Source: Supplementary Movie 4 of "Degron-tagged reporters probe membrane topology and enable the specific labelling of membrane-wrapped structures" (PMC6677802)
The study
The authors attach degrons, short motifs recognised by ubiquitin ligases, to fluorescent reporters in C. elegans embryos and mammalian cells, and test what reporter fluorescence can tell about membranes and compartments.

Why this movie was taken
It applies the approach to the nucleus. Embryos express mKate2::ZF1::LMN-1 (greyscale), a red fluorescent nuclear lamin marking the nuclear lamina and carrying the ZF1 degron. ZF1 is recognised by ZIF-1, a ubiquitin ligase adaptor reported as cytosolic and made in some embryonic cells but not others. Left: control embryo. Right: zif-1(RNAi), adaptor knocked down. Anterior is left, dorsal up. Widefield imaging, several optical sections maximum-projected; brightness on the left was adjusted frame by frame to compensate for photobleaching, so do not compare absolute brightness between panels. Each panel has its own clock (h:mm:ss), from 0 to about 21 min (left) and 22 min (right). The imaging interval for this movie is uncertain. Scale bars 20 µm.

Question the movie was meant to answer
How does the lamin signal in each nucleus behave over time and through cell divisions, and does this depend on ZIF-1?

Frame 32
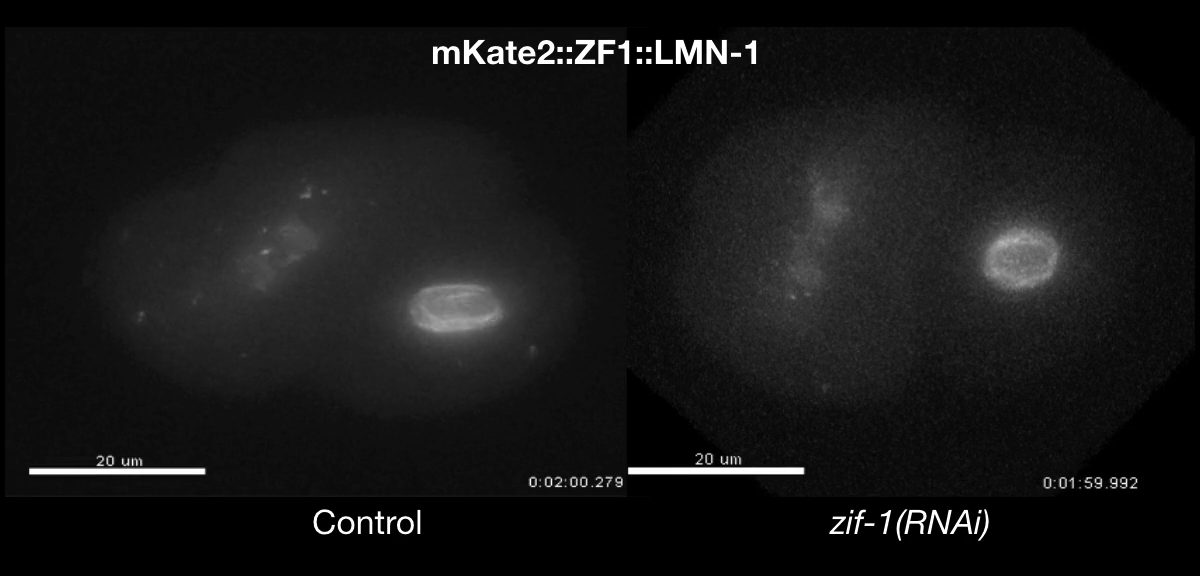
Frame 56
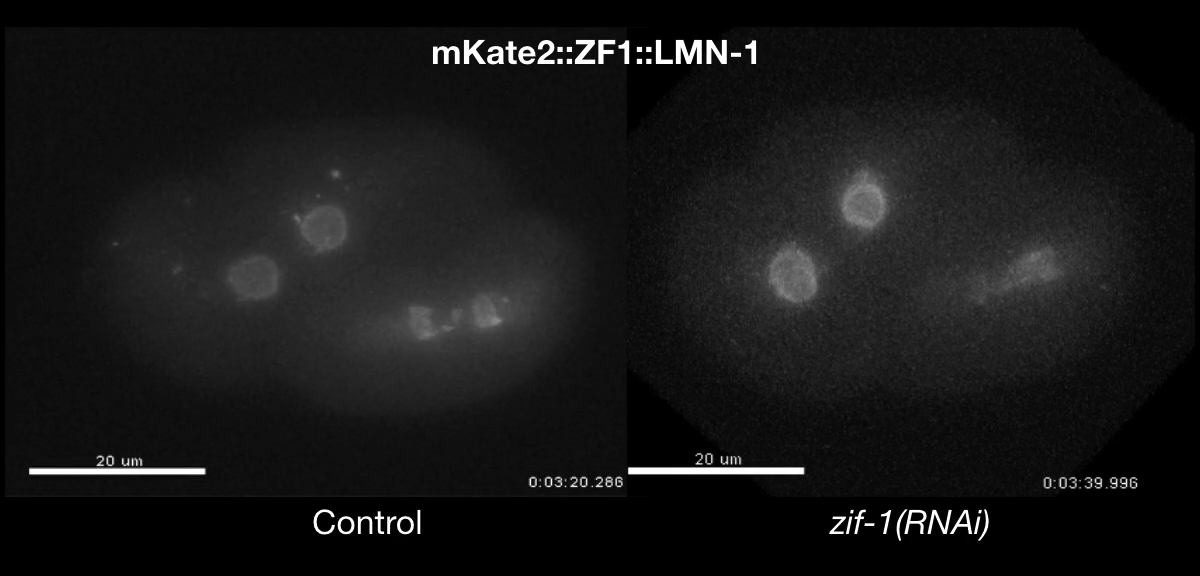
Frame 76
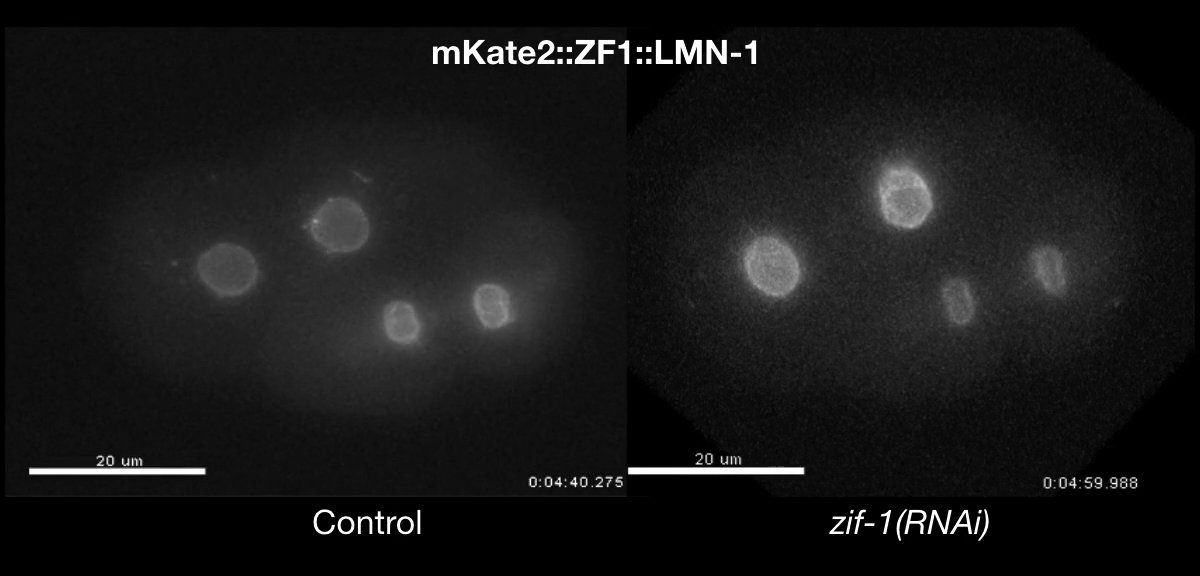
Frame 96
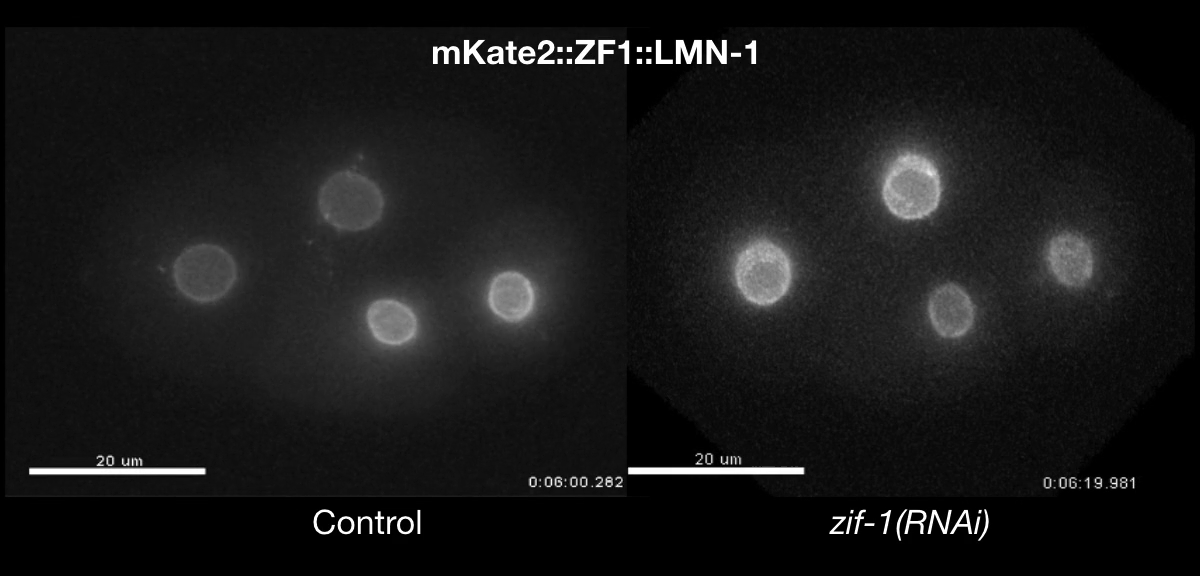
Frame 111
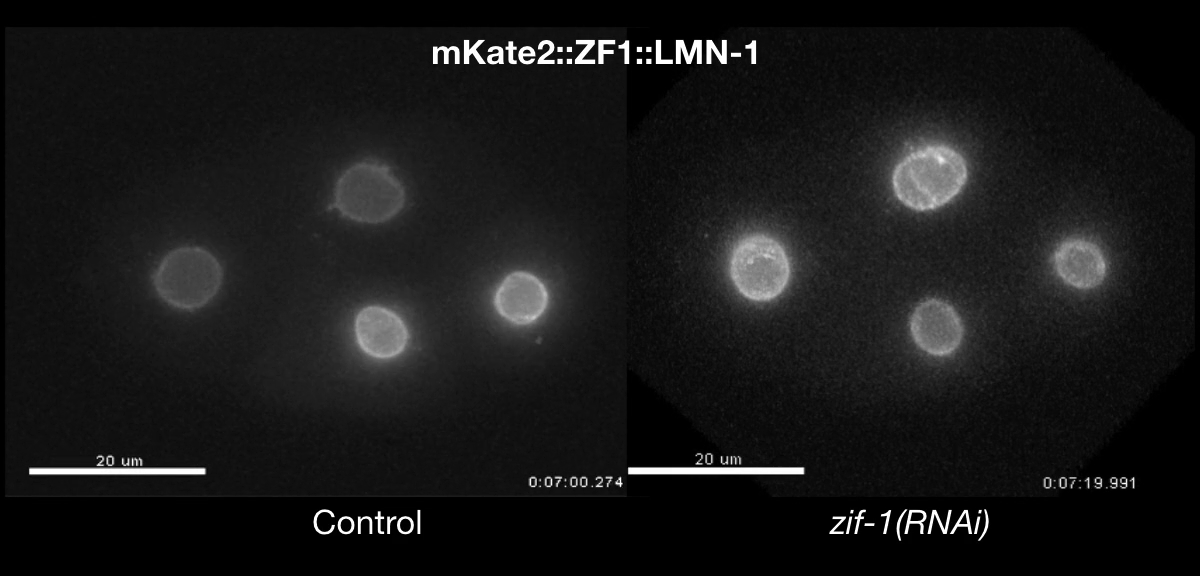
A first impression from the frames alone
Posterior-lineage laminae may pass partly assembled to daughters, so their survival need not mean only low ZIF-1. Seen: control P1, and later P2, narrow into parallel lengthwise walls, pinch at mid-length and part into two textured clusters, which become plates or creased nuclei. Textured lamin stays visible throughout. Control AB instead breaks into scattered remnants before faint clouds gather, and its daughters nearly vanish. EMS is intermediate, with thin beads and weak clusters. Inference: if part of the lamina stays polymerised or membrane-bound around the spindle, it could be sheltered from ZIF-1 and inherited directly. That would add a structural explanation to the lineage difference usually attributed to ZIF-1 levels. The zif-1(RNAi) P1 and P2 fade into a more diffuse haze, so the difference may partly be focus, viewing angle or sampling.

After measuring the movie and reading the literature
Posterior cells dismantle their lamina later in division
In the two worm embryos filmed, posterior-lineage cells still held more of their nuclear lamina just before the daughter masses parted than anterior-lineage cells did, with or without the destroying factor ZIF-1, but nothing measured shows that this shields lamin from ZIF-1 or explains why posterior lamin survives.

The decisive tests are missing: no marked lamin was followed to a daughter, ZIF-1 was not forced into P2, and chromosomes are not labelled. What follows is two embryos.

When P1 of a worm embryo divides, its lamina draws out along the spindle into a barrel with two bright walls. P2 and EMS do the same, and all three do so again when ZIF-1 is knocked down: 6 of 6 divisions. Control P1 and P2 pinch into two textured clusters; RNAi P1 and EMS are hazier. Control AB becomes a crenated ring, spots, then clouds, and its daughters' laminae vanish. The first reader saw this correctly.

Part of the contrast is a matter of phase and angle. Matched to the last step before the masses part, AB-lineage laminae lengthen too, RNAi AB as much as P1, and wall contrast does not sort by lineage. What does sort is the amount. At that step 37-54% of the mother's signal remains in 6 of 6 P-lineage divisions, and 25% in the 3 AB-lineage divisions whose parting can be seen. It holds without ZIF-1. A one-step (20 s) error in phase does not close the gap; two steps would. The lowest level reached later overlaps between lineages, except that P2 stays highest.

Does the extra lamina shield lamin from ZIF-1? Nothing here shows it. AB holds 25% with or without ZIF-1 and the embryos part only afterwards, 29% against 88% regained. RNAi AB and ABa dismantle early yet recover (88 and 63%). P1 falls to about a fifth and its daughters return to 67-70% in both embryos, so most of their lamin did not stay in walls. EMS has walls, yet its daughters regain less with ZIF-1 present (44 v 62%, one division each). A minor carry-over, most likely in P2, remains possible.

The source paper shows AB-lineage breakdown and uses posterior nuclei as references. It tests lamina protection in HeLa cells and finds none, and shows that lamin without the degron stays even between anterior and posterior nuclei. It also reports disrupted nuclei in about 90% of RNAi embryos, so that panel is not a clean normal state.

Late, side-wall lamina is known in the zygote. Left as new is an AB/P timing difference independent of ZIF-1, for which I found no paper. AB-enriched PLK-1 is a possible, untested cause. I put the new reading at one in three.

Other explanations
R1. Shelter of assembled lamin from ZIF-1 (first reader). For: more lamina remains at parting in 6 of 6 P-lineage divisions; interphase lamina is lost slowly. Against: points 2-5; in HeLa, interphase lamina is degraded once the adaptor enters the nucleus, not significantly slower than in mitosis (other species and adaptor). 0.1 as an important contributor.

R2. Viewing angle. For: control ABa/ABp and RNAi ABp never showed parting and stay near-round, as in end-on view; RNAi AB shows parallel walls at f8-13. Against: AB (both) and RNAi ABa part in plane, and still hold 25% v 37-54%. Explains much of the shape difference: 0.65; explains the amount: 0.2.

R3. Phase set by the lamina itself. "Parting" was read from lamin, and faint AB clouds may be re-forming daughters, later than the parting of P-lineage walls. A one-step error is tolerated, two steps are not. 0.35 that this produces the amount difference.

R4. Late AB reference. AB was already collapsing at f3; this raises its percentage, so works against the difference. It does not apply to RNAi ABa.

R5. AB-enriched mitotic regulators such as PLK-1 or CYB-3 (abstract) cause earlier dismantling. Untested cause, 0.25.

R6. Excess tagged lamin. Disrupted nuclei rise from about 30% (n = 32) to about 90% (n = 22) with zif-1 RNAi, so the RNAi panel is not a clean normal state. 0.2.

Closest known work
NEAREST: PMC7544505 (opened). C. elegans zygote: lamina opens first near centrosomes, persists at the sides, disperses at the metaphase-anaphase transition under PLK-1 (citing Lee et al. 2000, not opened). Same: side walls and late dispersal. Differs: one-cell stage, lamin undetectable at anaphase. Left as new: comparison of AB with P lineage, and independence from ZIF-1.

PMC6677802 (source, opened): same movie; explains loss by ZIF-1 access at breakdown; no posterior walls or lineage timing.

PMC8491657 (opened): Drosophila neural stem cells keep and partition a mitotic lamina; more complete, other organism.

PMC10488725 (opened): unequal lamina disassembly between pronuclei in spd-3 mutants with more PLK-1; not blastomeres.

PMC7859328 (opened): PLK-1 richer in AB; P1 spindle orthogonal to AB; no lamina result in passages read.

PMC7072835 (abstract only): CYB-3 higher in AB than P1 and in EMS than P2.

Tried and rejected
WITHDRAWN: "AB does not lengthen". Phase-matched, RNAi AB reaches 2.61 and overlaps P1/P2. WITHDRAWN: "residual lamin does not sort by lineage": true for the minimum, false at matched phase. Wall contrast tried as a texture measure: no lineage sorting. Thresholded residual undercounts faint EMS (9 v 19-23%) and P2; fixed circles preferred. Loss case for the measure: control ABa falls to 1%. Cytoplasm patches usable for control P1 only (18.6 to 35.1 to 23.5 grey levels); EMS and ABx patches catch glare from moving nuclei, and control ABa showed no rise. Repeated frames are display holds. Four searches on lineage differences in lamina breakdown found none.

